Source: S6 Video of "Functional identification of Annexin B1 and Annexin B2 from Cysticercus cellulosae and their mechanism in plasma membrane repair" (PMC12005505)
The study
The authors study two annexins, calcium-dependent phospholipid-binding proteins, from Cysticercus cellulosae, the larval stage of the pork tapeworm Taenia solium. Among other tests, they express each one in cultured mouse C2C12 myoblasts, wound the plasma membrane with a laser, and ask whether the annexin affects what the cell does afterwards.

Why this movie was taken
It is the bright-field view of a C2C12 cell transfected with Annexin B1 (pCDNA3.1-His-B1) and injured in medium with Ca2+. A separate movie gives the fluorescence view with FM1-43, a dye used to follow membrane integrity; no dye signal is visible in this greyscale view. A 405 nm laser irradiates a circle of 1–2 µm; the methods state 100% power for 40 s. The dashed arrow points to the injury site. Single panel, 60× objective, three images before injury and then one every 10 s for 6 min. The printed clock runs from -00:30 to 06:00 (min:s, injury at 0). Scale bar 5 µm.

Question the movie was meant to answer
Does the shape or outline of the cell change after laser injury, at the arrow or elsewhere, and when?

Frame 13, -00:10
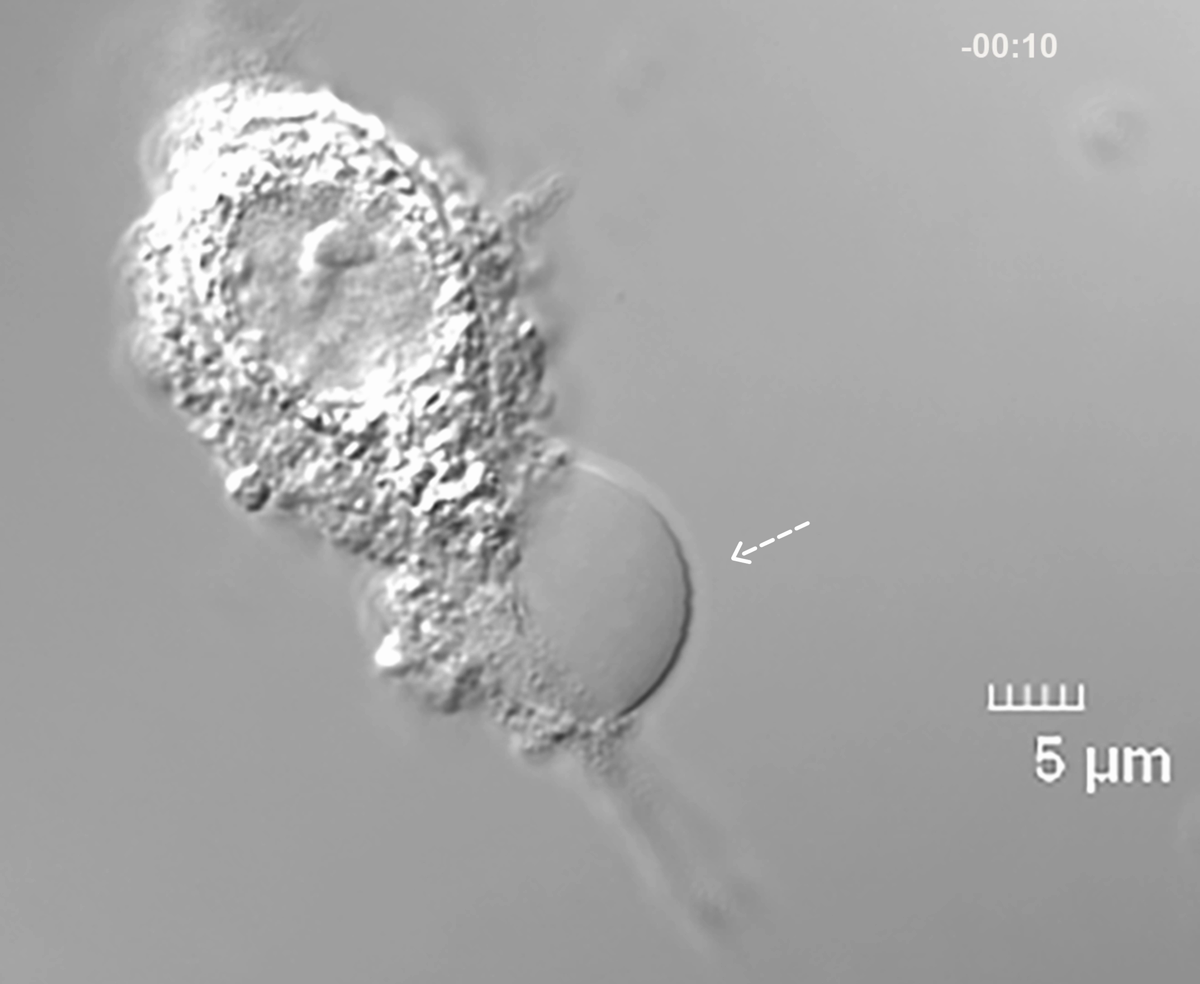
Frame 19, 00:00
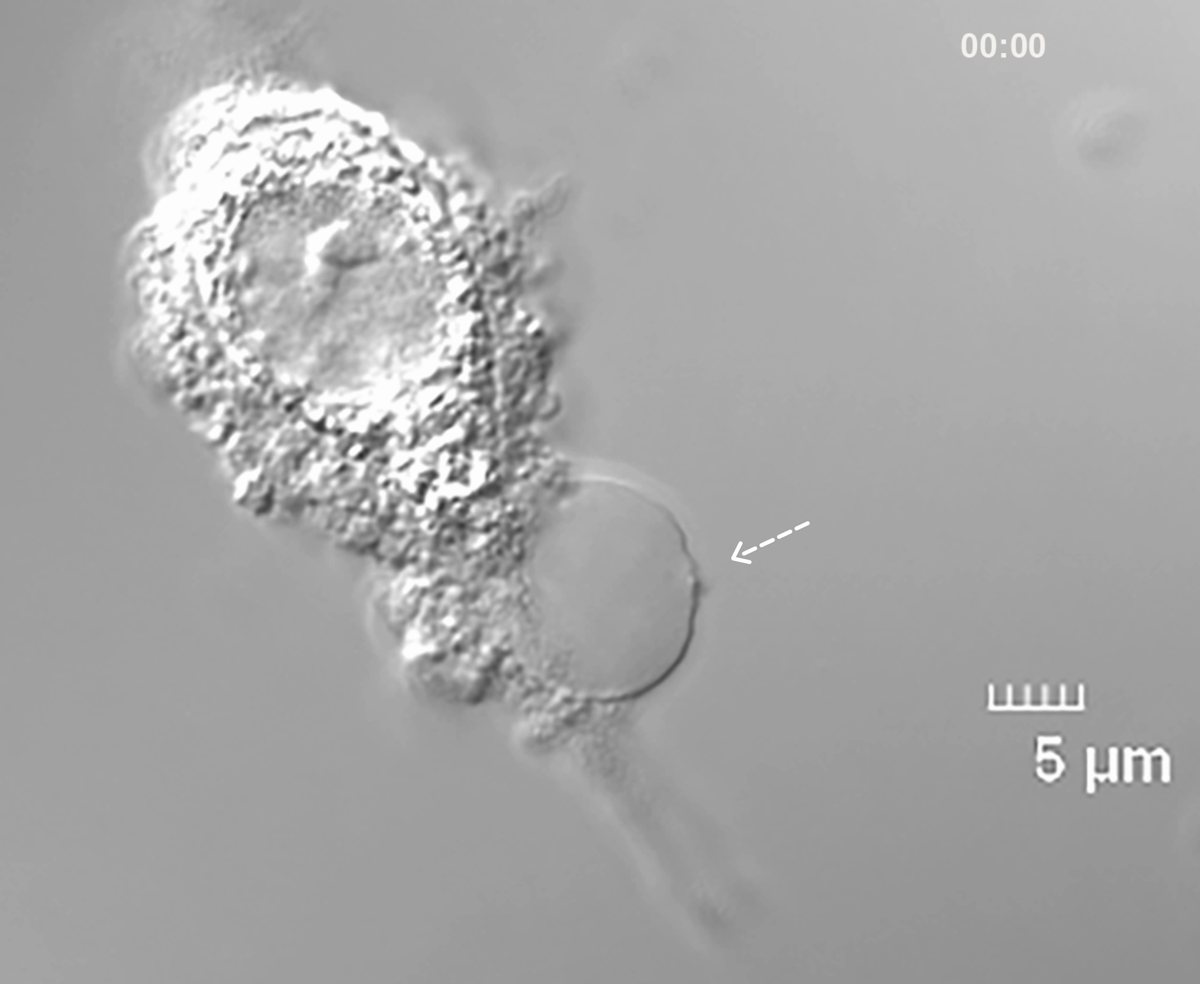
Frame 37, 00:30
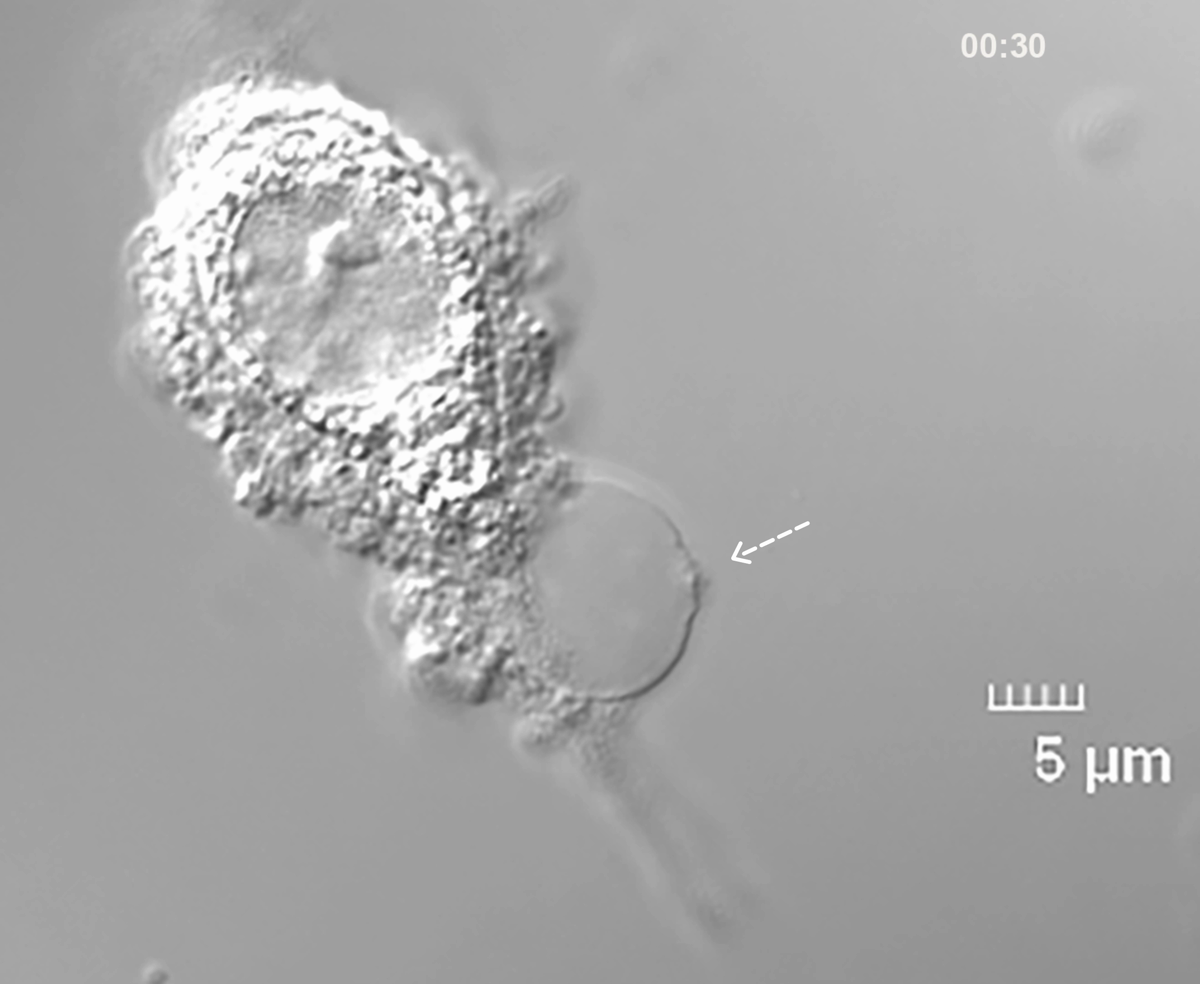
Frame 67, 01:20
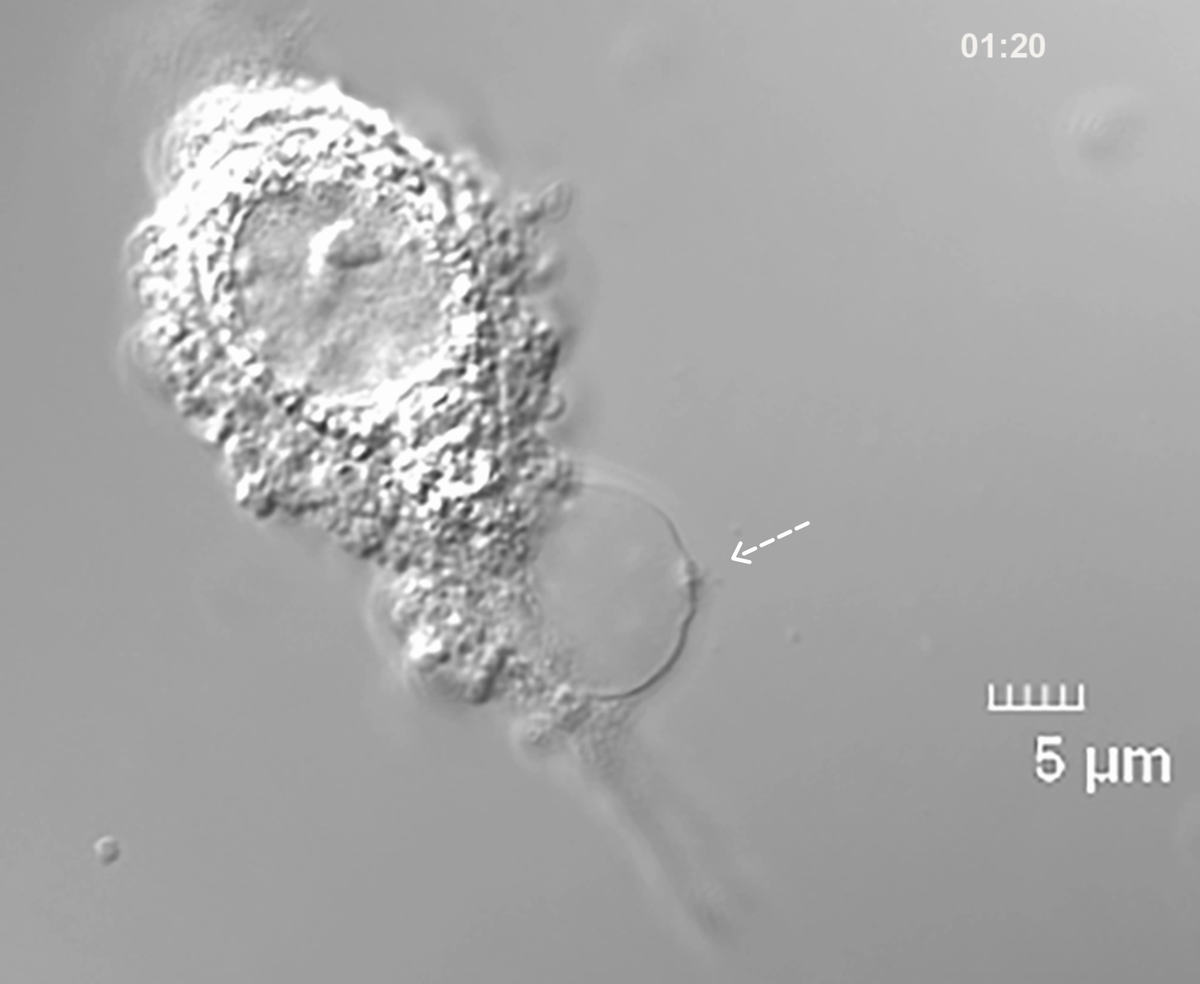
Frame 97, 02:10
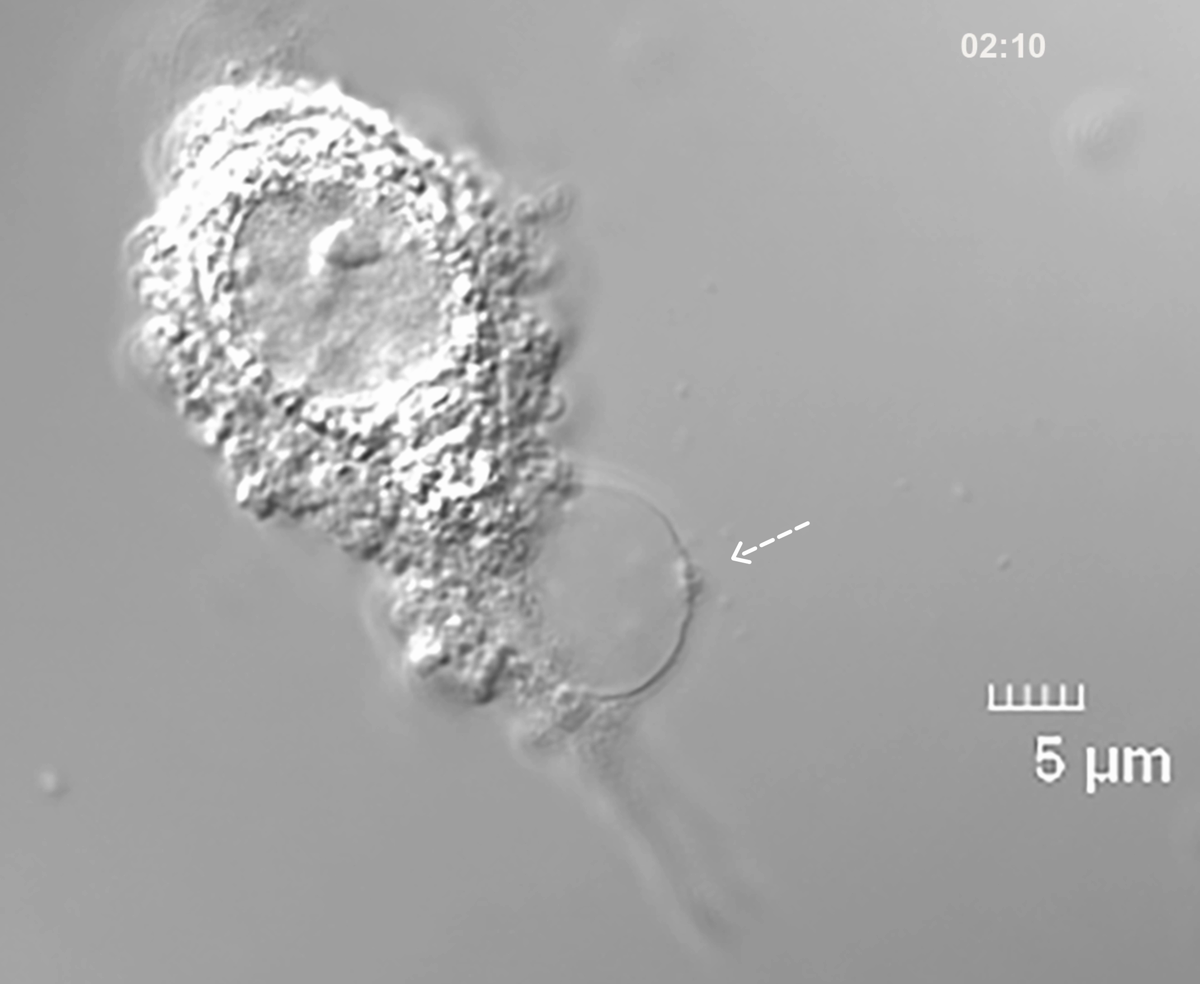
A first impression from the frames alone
The struck bleb becomes an optical ghost without deflating. Seen: between -00:10 and 00:00 the bleb's thick edge and interior shading lose about half their contrast, and they keep fading until about 02:00. The bleb stays inflated and becomes rounder, about 1.3 µm shorter along the flank. The packed granules and the out-of-focus trailing process keep their appearance. Known: differential-interference-type contrast follows refractive-index gradients, so lower contrast at similar size implies contents closer to the medium. Inference: the bleb loses or dilutes cytosolic protein but keeps enough membrane tension or a thin cortex to hold its shape. The dense cytoplasm at its base may slow loss from the cell body, so the bleb would act as a partly separate, sacrificial compartment. This separates loss of contents from mechanical collapse, which an outline measurement alone would miss.

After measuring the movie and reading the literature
A wounded cell bubble fades but stays round
In two of two filmed cells whose clear surface bubble was struck by a laser, one with and one without the worm protein, the bubble lost about 85% of its optical shading over minutes while staying bulged, which probably but not certainly means that its protein leaked away.

Two things are missing and should come first. No movie shows an unstruck or sham-exposed bleb, and none gives calibrated phase or a cytosolic protein signal. What follows is a measured optical change with an inferred cause.

The C2C12 cell in this movie carries a large clear bleb before the laser is fired. It has a thick dark rim and a shaded interior. At the first image after injury both are weaker, a small nub marks the struck rim, and the bleb then fades to a thin outline. I integrated the shading from the medium to the bleb centre, which in this contrast roughly follows protein mass. It was steady before injury (0.85%), 0.68 of baseline at 00:00, 0.28 at 02:00 and 0.13 at 06:00, with a time constant of 87 s. The first reader was right about the event but overstated the first step and ended the fading too early. Bleb area fell 14-20%, so it shrank and rounded without collapsing.

Artefacts explain it poorly. Background, nuclear texture and upper granules hardly change, though granules beside the bleb weaken. In S2 an untransfected cell has its own bleb near the arrow, and a matching measure falls to 0.45 at once and 0.16 by 06:00; its outline is dented at first. That makes 2 of 2 struck blebs. Annexin B1 is not needed for the fading. With one cell each, differences in speed mean nothing yet.

The best reading, about 80%, is loss of soluble protein from the bleb. Water entry would dilute contents but not remove mass, and the area shrank. Some contents may have returned to the body, whose granular front moved about 1.2 µm toward the bleb.

The stronger claim, a sacrificial compartment shielded by its base, is not supported. The S6 body flank was measurable only with 9% error and gave mixed values. In S8, a cell without a bleb, the body edge weakened to about 0.47, which speaks against bleb-only loss unless edge spreading explains it; in S4, without calcium, it stayed near 1. The S5 dye movie reads zero in the bleb throughout because its display is clipped.

The paper prints both cells in Fig 6 without remarking on the fading, and Fig 7 plots dye alone. Its Discussion already cites blebs as traps that confine loss of cytoplasm. Searches found no report of phase contrast loss in a laser-struck bleb, but leakage from a wounded cell is ordinary. I call it a real observation and a new case of a known kind.

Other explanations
1) Focus or illumination change (about 7%). For: bleb moved and reshaped at the same step, a halo lies on its upper rim, nearby granules weaken. Against: steady background and fine texture, slow decay for 3 min, repeat in S2. No focus series exists to exclude it. 2) Pure dilution by water (about 5%). For: expected after injury. Against: projected area falls, and dilution conserves mass. 3) Bleb thinning in depth at constant concentration (about 8%). For: depth is not seen. Against: the outline stays rounded, and 0.13 would need a nearly flat disc. 4) Return of contents into the cell body (about 15%, a route within net loss from the bleb). For: base granules shift 1.2 µm toward the bleb and the bleb shrinks. Against: mixing with dense cytoplasm would not be expected to bring the bleb near the index of the medium; not excluded. 5) Annexin B1 as necessary cause: rejected by 1 of 1 untransfected cell (0.16). An effect on speed cannot be judged with one cell each. 6) Loss from the whole cell rather than the bleb only: open.

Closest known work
PMC12005505 is the only paper opened: same cells and images; it cites blebs as traps that confine loss of cytoplasm; it does not report contrast loss or its time course. What is left as new is only the measured fading of two struck pre-existing blebs at nearly held shape. Its reference 56 is the nearest in concept. I also recalled from memory, as a lead only, work on blebbing and Annexin A1 protecting cells against streptolysin O; a search did not find it, so whether it already shows emptied blebs is unchecked. Seen as search openings only, not opened: PMC13374510 (annexins form a plug at the damage site); PMC9938277 (toxin causes potassium and LDH leakage with blebbing); PMC8293990 (swelling and blebs in pyroptosis). Searches on refractive index or dry mass with wounding and on laser ablation of blebs gave no direct match; they cover titles and abstracts of openly licensed papers only.

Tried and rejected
Circle radius as a size measure: rejected, only a short arc is visible and the fit jumps; segmentation was used instead, with one failed frame at 300 s. A trial scale of 12.4 px/µm in early scripts came from a clipped search box and was replaced. S6 lower-left body edge: no usable edge, since it runs nearly parallel to the integration line. S2 body edge: tiny baseline, unstable ratios of 0.89-6.5. S6 right flank: weak bound only; detected edge jumps and partly lies on the bleb rim. S8 fall to about 0.47: not accepted as mass loss because the detected edge moves about 30 px, but listed as contrary evidence. S4 body edge 0.92-1.01: no fall, but no bleb. FM1-43 in the bleb: uninformative. Annexin as necessary cause: rejected by S2.

